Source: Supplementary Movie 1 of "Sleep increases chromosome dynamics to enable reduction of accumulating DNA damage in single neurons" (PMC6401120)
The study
The authors image marked chromosomes in single cells of living zebrafish larvae, and study how their movement relates to sleep and wakefulness, neuronal activity and DNA double-strand breaks.

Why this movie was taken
It introduces the imaging and tracking method. Larvae are 6 days old, tg(HuC:Gal4)/tg(uas:EGFP-Terfa), mounted in agarose and paralysed. Green is EGFP-Terfa, a telomere marker expressed in neurons; it appears as spots inside nuclei. The movie opens with an overview of the larval brain, with a red box on one area; a later part, labelled "Imaris Analysis", shows tracks over the spots, coloured by time (blue early, red late). The boxed brain region and the time of day are not labelled, and it is not certain that the tracked nuclei come from the box. Per the methods, each time-lapse is 50 confocal stacks of 30 planes; the text gives 9.5 min, and the printed time label reads 0:09:24.964. Scale bar 2 µm in the tracking part. Opening or label frames are not real time.

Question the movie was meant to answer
Can individual telomere spots be followed in neurons of a live larva, and how do they move over several minutes?

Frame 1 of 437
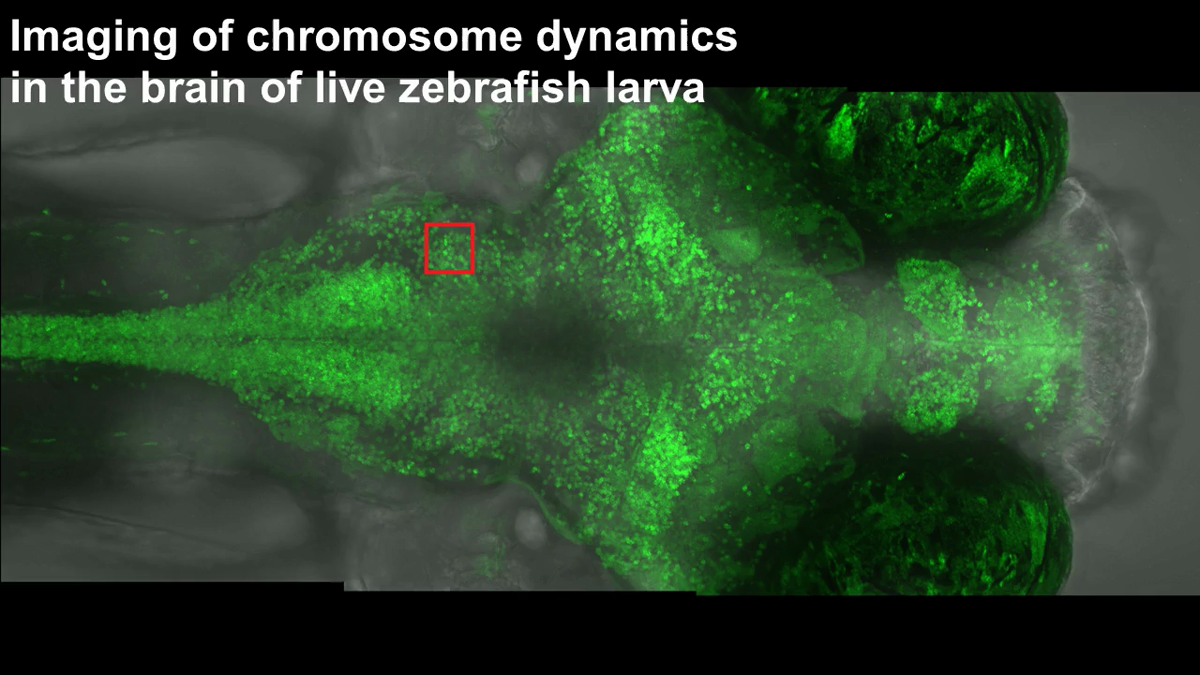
This is the brain of a living 6-day-old larva, from forebrain between the eyes, through the midbrain, to hindbrain and spinal cord. The HuC promoter drives Gal4 in neurons, which switch on EGFP-Terfa, a fusion of zebrafish TRF2, the shelterin protein encoded by terfa, whose DNA-binding domain recognises telomeric repeats [PMC8887477]. Labelled neurons pack the forebrain, midbrain and hindbrain as dense, round cell bodies of uneven brightness, suggesting that expression varies from cell to cell, as is common with Gal4/UAS. The tectal neuropil, rich in axons and dendrites, is only dimly and diffusely lit, perhaps by unbound fusion protein or out-of-focus signal. The patchy eye signal may be pigment-cell reflection or autofluorescence, so I would not read it as neuronal.

Neurons at this stage are mostly postmitotic, so their chromosomes stay in interphase. In other cells, interphase telomeres jiggle within small territories, driven by thermal and ATP-dependent forces and restrained by chromatin and nuclear attachments; in HeLa cells most telomere motion is confined [PMC9302598]. The experiment asks whether single telomeres can be followed here and how far they wander in minutes; the wider study relates this motion to sleep, activity and DNA breaks.

At this scale only cells, not telomeres, are resolved. The box marks neurons on one side of the hindbrain. This still overview shows no motion, and the paralysed larva's sleep or wake state cannot be read from it.

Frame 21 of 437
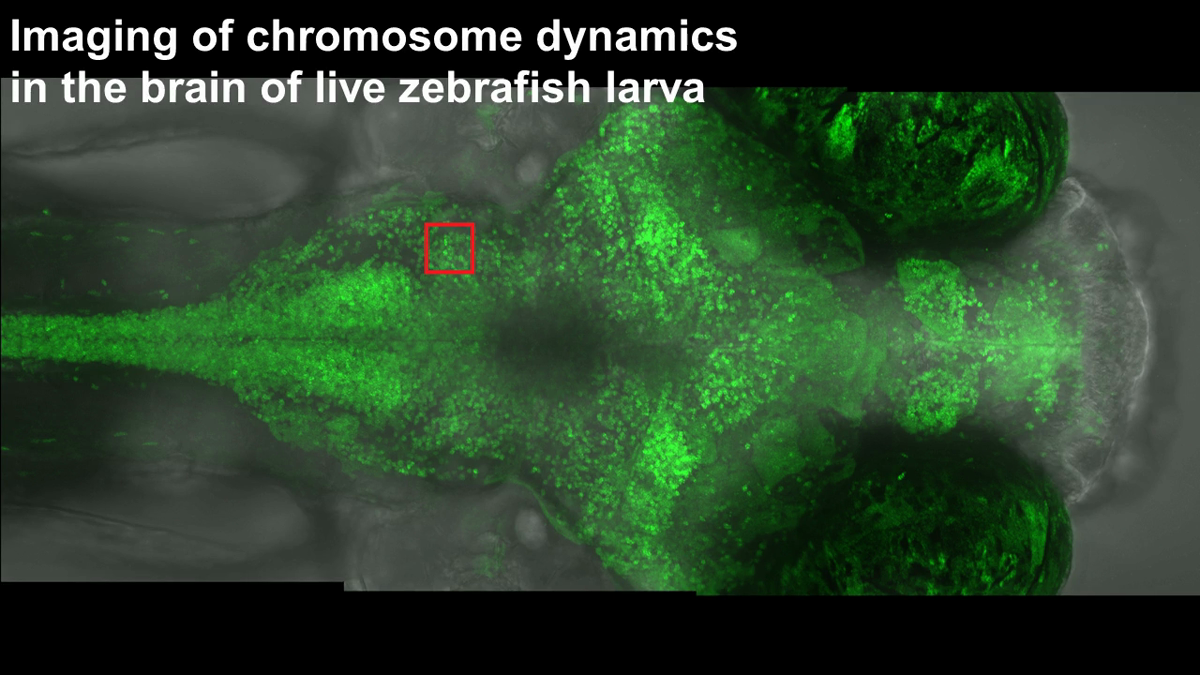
The neurons show no change over this interval: every labelled cell from forebrain to spinal cord keeps its place and brightness, because the same still overview is being held on screen. This stillness therefore says nothing about whether telomeres are moving, how stable the mount is, or whether the larva is asleep or awake. Telomere motion, typically well under a micrometre to about a micrometre over minutes in other interphase cells, would in any case be invisible at this magnification.

The held view does show where the reporter is expressed. Neurons fill the hindbrain and continue into the spinal cord as a closely packed column, while the flanking trunk tissue is almost dark, as expected for a HuC-driven transgene. A few small, elongated signals lie beside the cord, roughly along the body axis. They may be muscle nuclei with leaky expression, peripheral neurons or autofluorescence; this image cannot tell which.

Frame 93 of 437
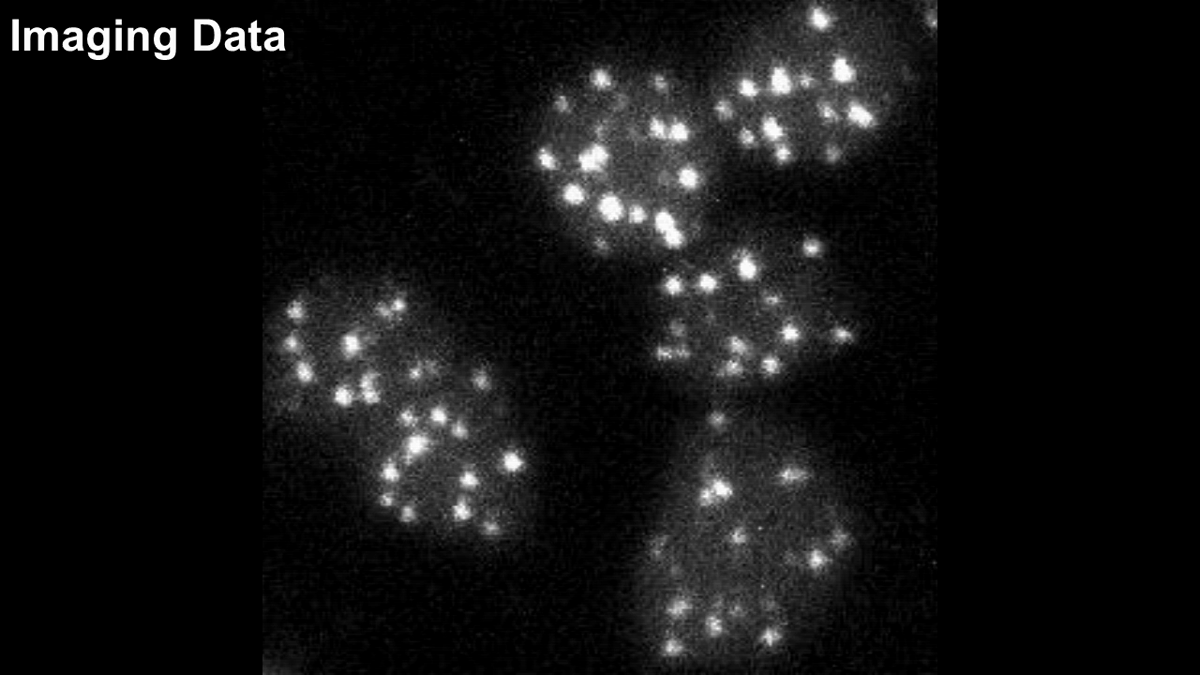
Within individual neurons, EGFP-Terfa now resolves as discrete telomere spots. The movie has cut from the whole brain to about six nuclei, possibly from the boxed hindbrain area, so this is a change of scale and not a response by the larva. The many separate spots and absence of condensed chromosome figures fit interphase nuclei.

Each nucleus shows only about ten to twenty clear spots, whereas a diploid zebrafish cell with 50 unreplicated chromosomes has 100 telomeres. Some spots probably contain several neighbouring telomeres, and others are too dim or lie outside the displayed depth. Brightness differences could reflect repeat length, clustering or focus. The spots sit both near the nuclear edges and over the interior, though a projection could place surface telomeres over the centre.

The faint haze filling each nucleus is probably unbound fusion protein plus out-of-focus signal; dark gaps probably hold cytoplasm or non-expressing cells. This single view shows that spots are distinguishable, but not yet how they move.

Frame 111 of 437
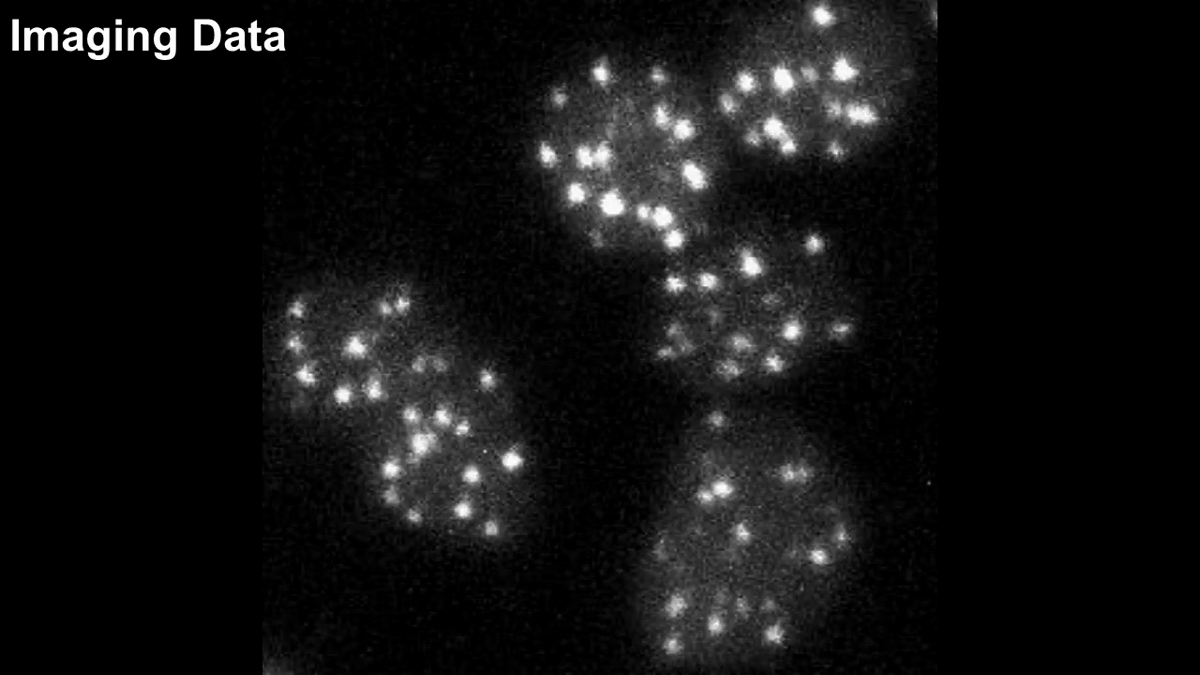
Telomeres in these neurons are now visibly moving, each by a small step within its own neighbourhood, while the nuclei stay in place and keep their overall spot pattern. That persistence lets most bright spots be matched individually, as tracking requires. Part of the displacement is a slight shift shared by several nuclei, probably tissue or sample drift, so only changes between neighbouring spots safely report chromatin motion.

Such changes are clear in the round nucleus near the top. Two touching telomere spots at its lower edge separate, one approaching a dimmer neighbour, and a merged spot inside resolves into two. In the large, dimmer nucleus at the bottom, another close pair also opens. This supports the idea that some spots contain several telomeres, although neighbours at different depths could separate similarly in a projection.

The local wandering fits chromatin-tethered interphase motion, probably thermal and ATP-dependent fluctuations; no spot crosses its nucleus. It cannot yet reveal sleep state or DNA damage.

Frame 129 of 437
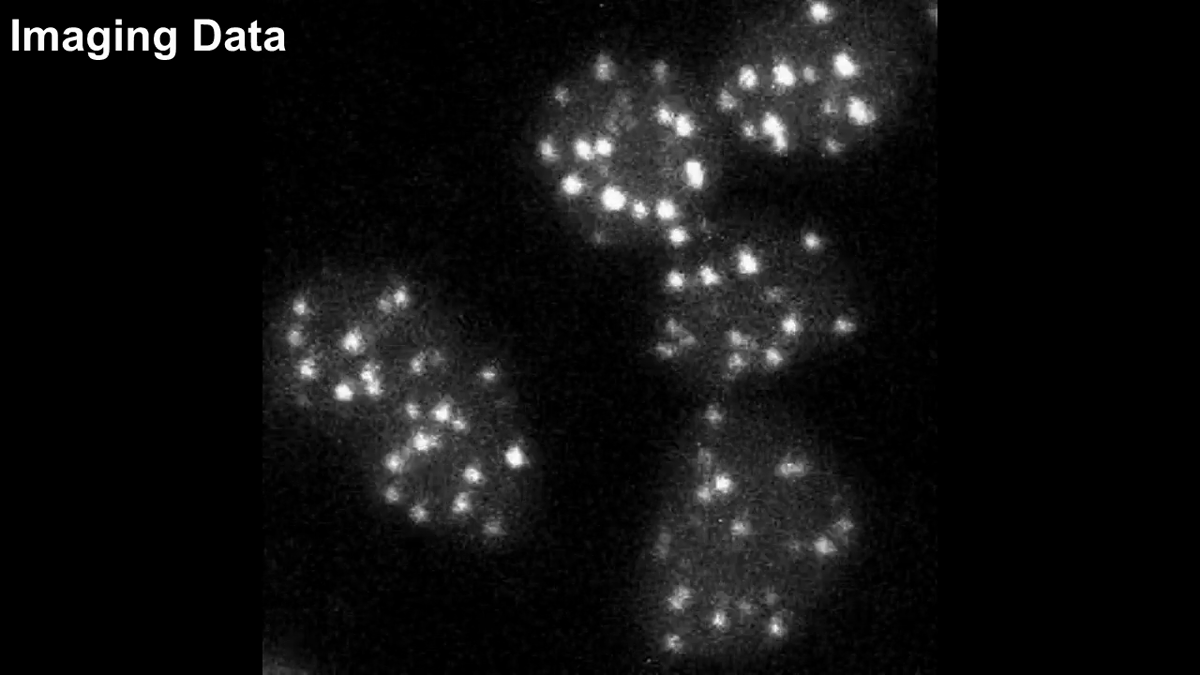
Telomeres in these neurons keep fluctuating around much the same positions, and neighbours that meet do not stay together. At the lower edge of the round nucleus, two adjacent spots fuse into one bright spot for part of the interval, then separate again. The close pair inside it does the opposite, spreading apart and then drawing back together, and in the large bottom nucleus the pair that had opened closes again. The separations I described earlier are therefore better read as phases of reversible wandering than as lasting dissociation.

This return motion fits telomeres held on an elastic chromatin tether, probably jostled by thermal and ATP-dependent forces. Transient overlap in a projection need not mean physical contact. Neighbouring pairs in different nuclei change independently, so the small upward drift shared by all the nuclei cannot explain this motion. Each nucleus keeps its overall spot pattern, but temporary merging is where tracking could swap identities.

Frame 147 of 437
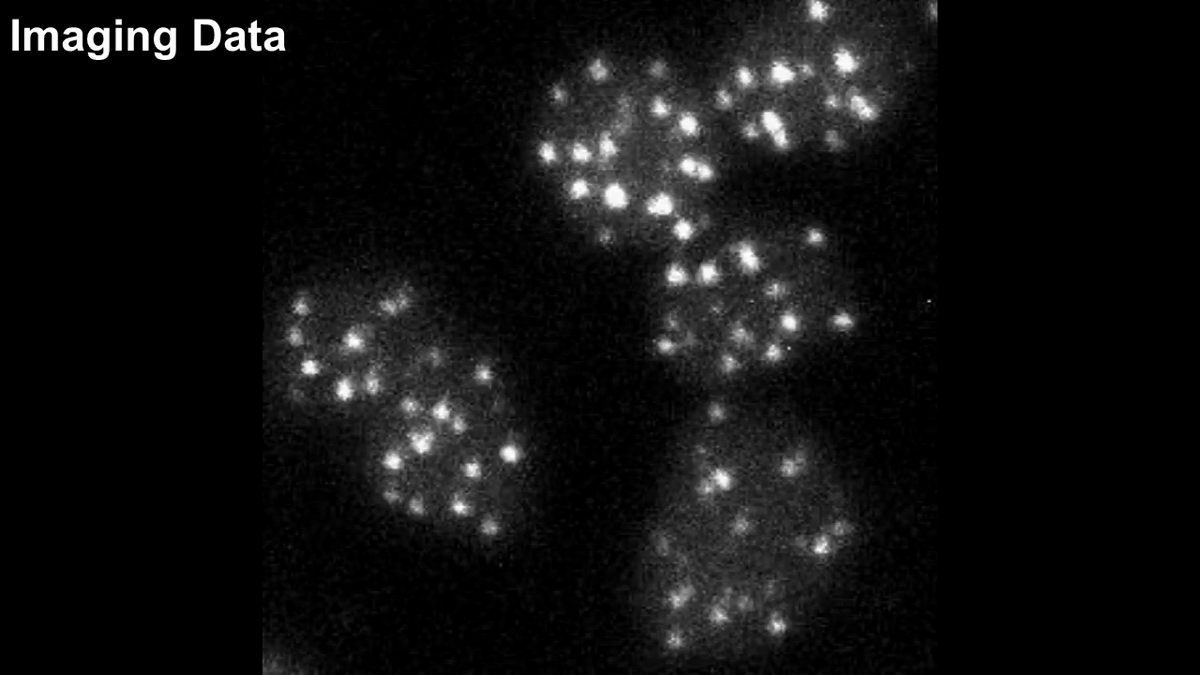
Telomeres in these neurons continue their local wandering, and the round nucleus shows both outcomes at once. At its side nearest the upper-right neighbour, one elongated bright spot gradually reorients and opens into two, so that signal probably held at least two telomeres. At its lower edge, a dim spot joins a brighter one late in the interval, matching the joining and parting described earlier. In the nucleus below it, a faint group also rearranges. These opposite changes within one nucleus argue against simple sample drift and fit separately tethered chromosome ends that move partly independently.

The round nucleus may also be turning slightly as a unit: spots along opposite edges shift in opposite directions, roughly consistent with a few degrees of rotation. Such rotation, perhaps from cytoskeletal forces or slight tissue deformation, would give neighbouring telomeres shared displacement, but is too small to explain the opening pair. Separating chromatin motion from whole-nucleus motion would therefore require correction for rotation as well as drift.

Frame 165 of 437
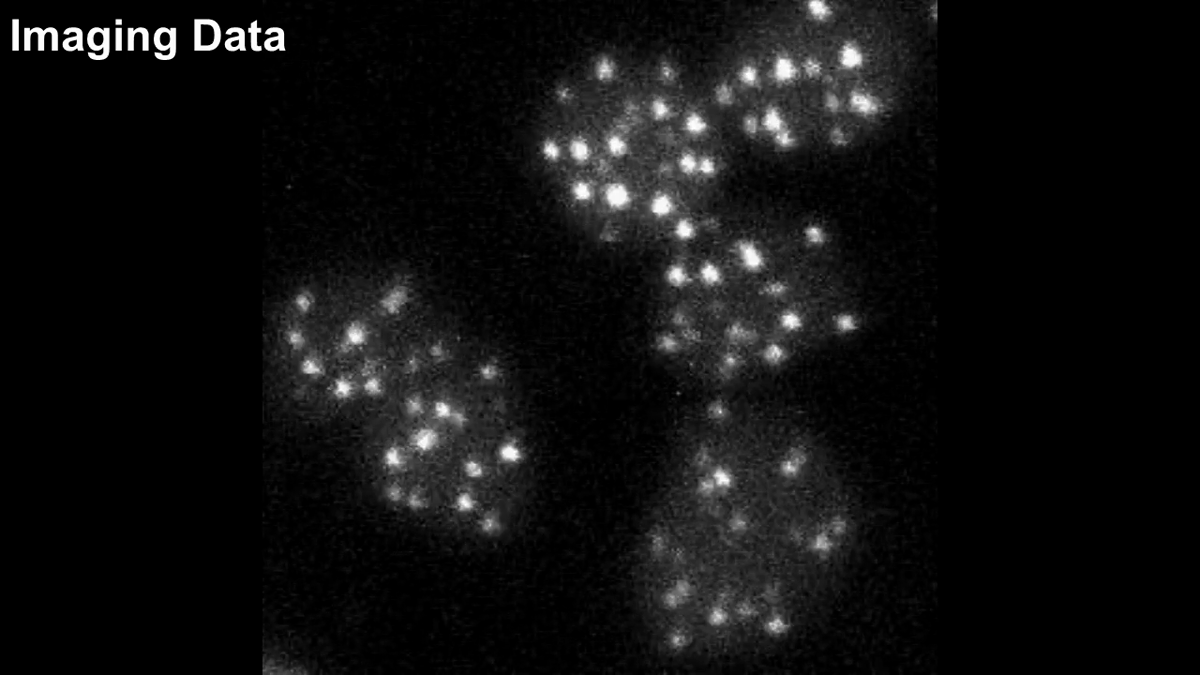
Telomeres in these neurons move little over this interval, most by less than a spot's width, and the nuclei keep their overall patterns. In the round nucleus, one interior telomere spot steps away from its neighbour, which barely moves, so probably the two are on separately tethered chromosome segments. The pair that opened earlier stays resolved, and the spot that had joined a brighter one at the lower edge now forms a single rounder signal. In the upper of the two left-hand nuclei, two neighbouring spots draw into one elongated signal, while a spot near the lower edge of the large bottom nucleus resolves into two.

The rotation I suggested finds little support: telomeres along the round nucleus's upper edge shift sideways while its lower bright row hardly moves, and both flanks rise slightly. Nuclear deformation, out-of-plane tilt or independent chromatin motion could explain this. Fainter signals in the nucleus below blur and re-form, perhaps by moving in depth, though noise limits tracking them.

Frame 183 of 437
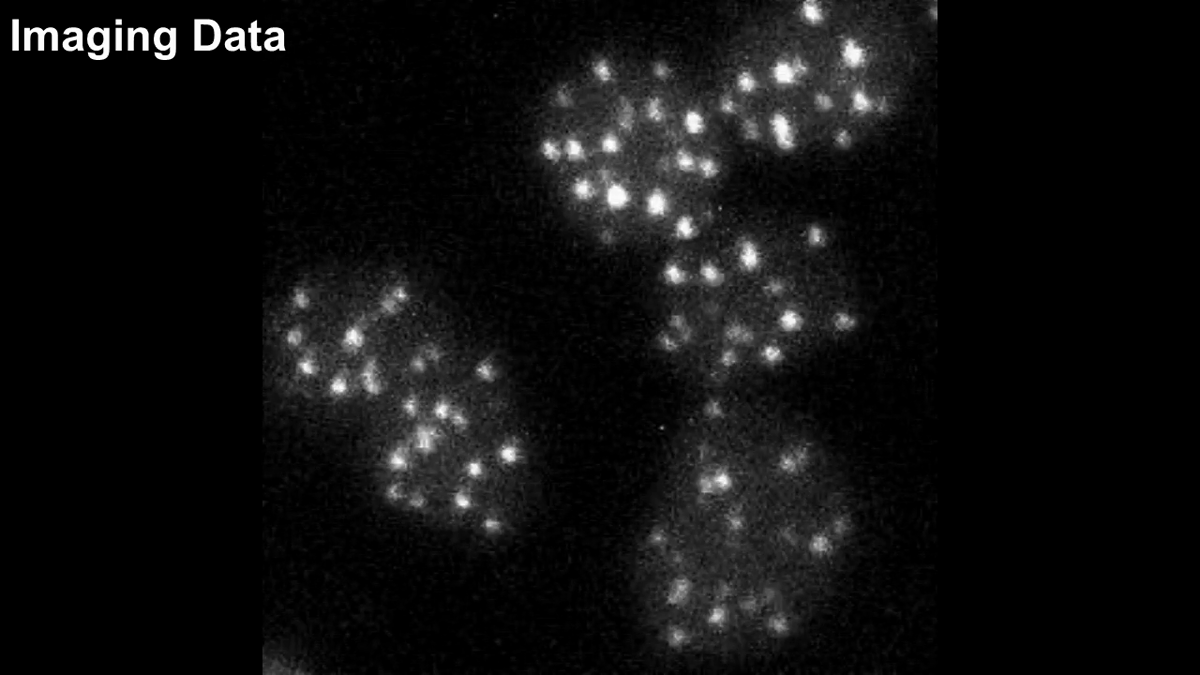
Telomeres in most of these neurons keep jostling locally, but in the upper-right nucleus many now move in a coordinated way. Its telomeres nearest the round nucleus descend gradually, those on the opposite side rise slightly, and upper and lower spots shift in opposite sideways directions. This roughly fits a small turn of the whole nucleus, perhaps driven by the cytoskeleton, although tilt or deformation could look similar in projection. The adjacent round nucleus does not match it, so sample drift alone is unlikely.

Local motion is layered on top. In the turning nucleus, a bright lower pair swings into line and closes into one elongated signal. In the round nucleus, two telomeres on its left flank draw together, then partly separate. The pair that had joined in the upper left-hand nucleus resolves again, while a close pair low in the large bottom nucleus merges. Such reversibility again favours tethered wandering over lasting association.

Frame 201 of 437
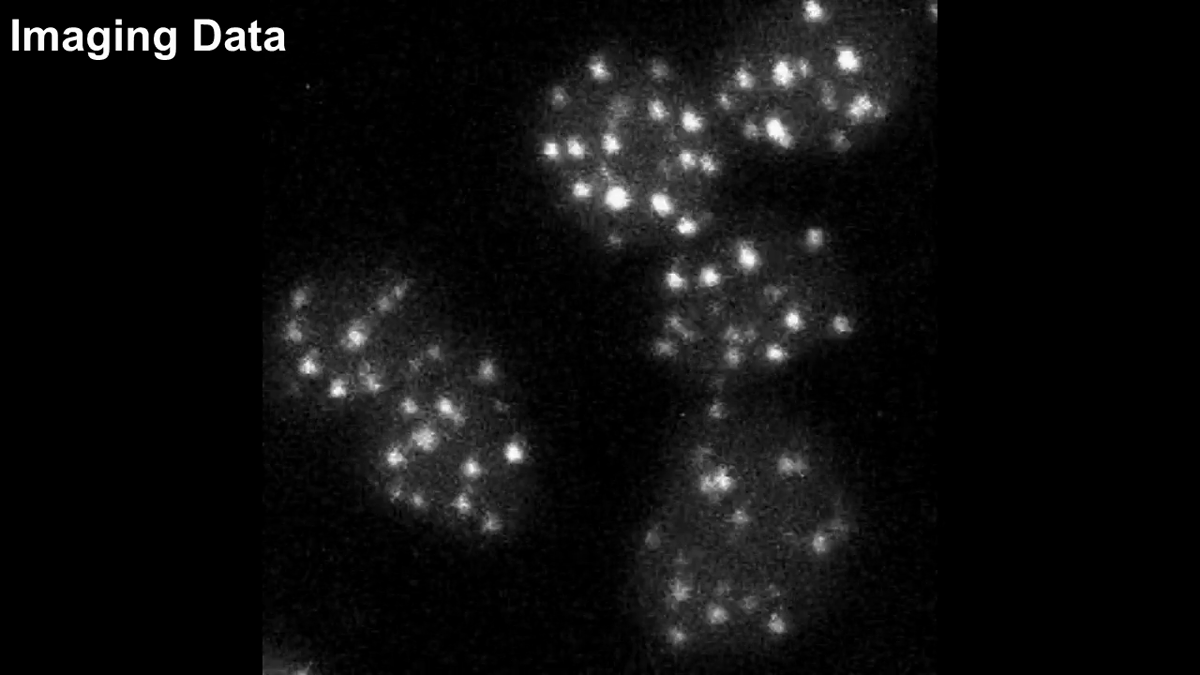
The upper-right nucleus now appears to swing back: its telomeres nearest the round nucleus rise slightly, those on the far side descend, and its bright lower signal moves sideways, reversing the turn in my last note. That motion is therefore better read as rocking than as sustained rotation. Cytoskeletal pulling or slight tissue deformation could cause it, although tilt remains possible. The round nucleus barely moves, so shared drift is not the explanation. The elongated lower signal also changes orientation against this turn, suggesting that its telomeres move partly independently of the nucleus.

Telomeres elsewhere keep wandering locally. In the lower left-hand nucleus, a bright telomere steps toward the outer flank while its interior neighbour shifts the other way, as another nearby pair draws together. The pair in the upper left-hand nucleus opens further, and a two-lobed signal low in the large bottom nucleus becomes rounder. Most spots remain identifiable, as single-telomere tracking needs.

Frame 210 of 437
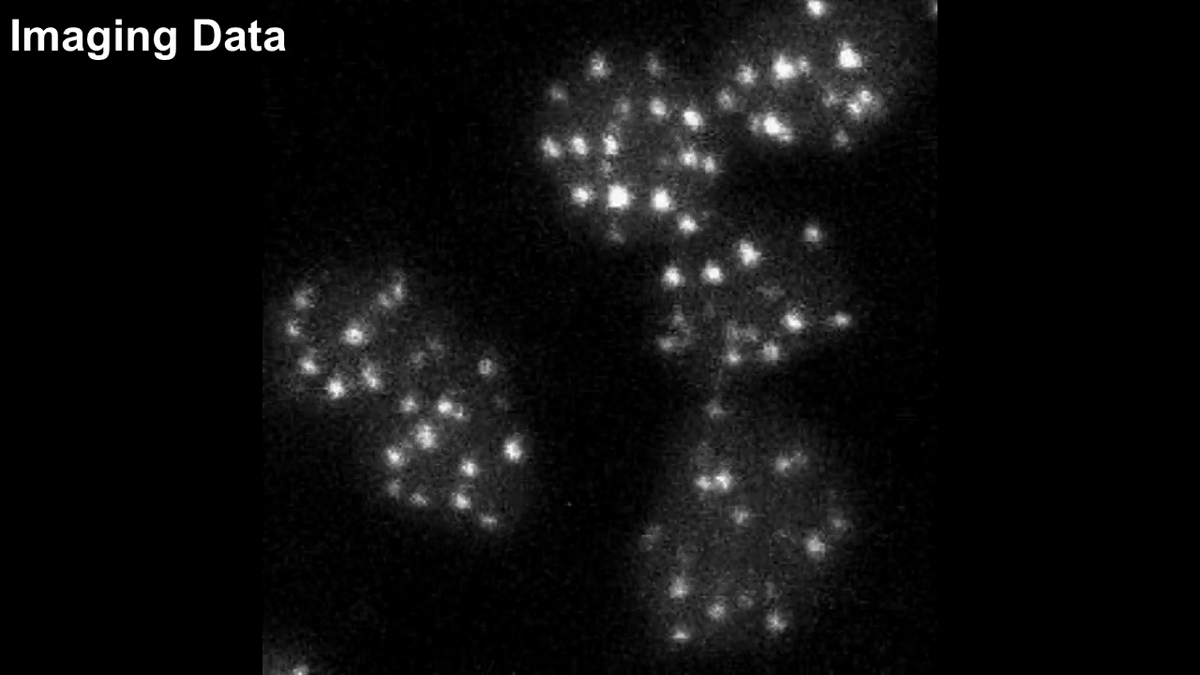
Telomeres in these neurons take small, largely independent steps, and several close neighbours come apart or together. The images update in only about two jumps, probably successive stacks some ten seconds apart, so these changes sample fast fluctuation rather than a trend. In the upper-right nucleus, a bright signal on its far flank loosens into several smaller ones, so it probably held several telomeres, although movement in depth could contribute. The bright central signal high in the large bottom nucleus resolves into two, while the pair I described as opening in the upper left-hand nucleus draws closer again.

In the nucleus below the round one, two bright neighbouring telomeres spread slightly apart, which the small upward shift shared by most nuclei cannot explain. The upper-right nucleus shows no clear further rocking: its flanks shift together, so whole-nucleus motion seems intermittent while local jostling continues. Most bright telomeres remain identifiable; the faint ones are least secure for tracking.

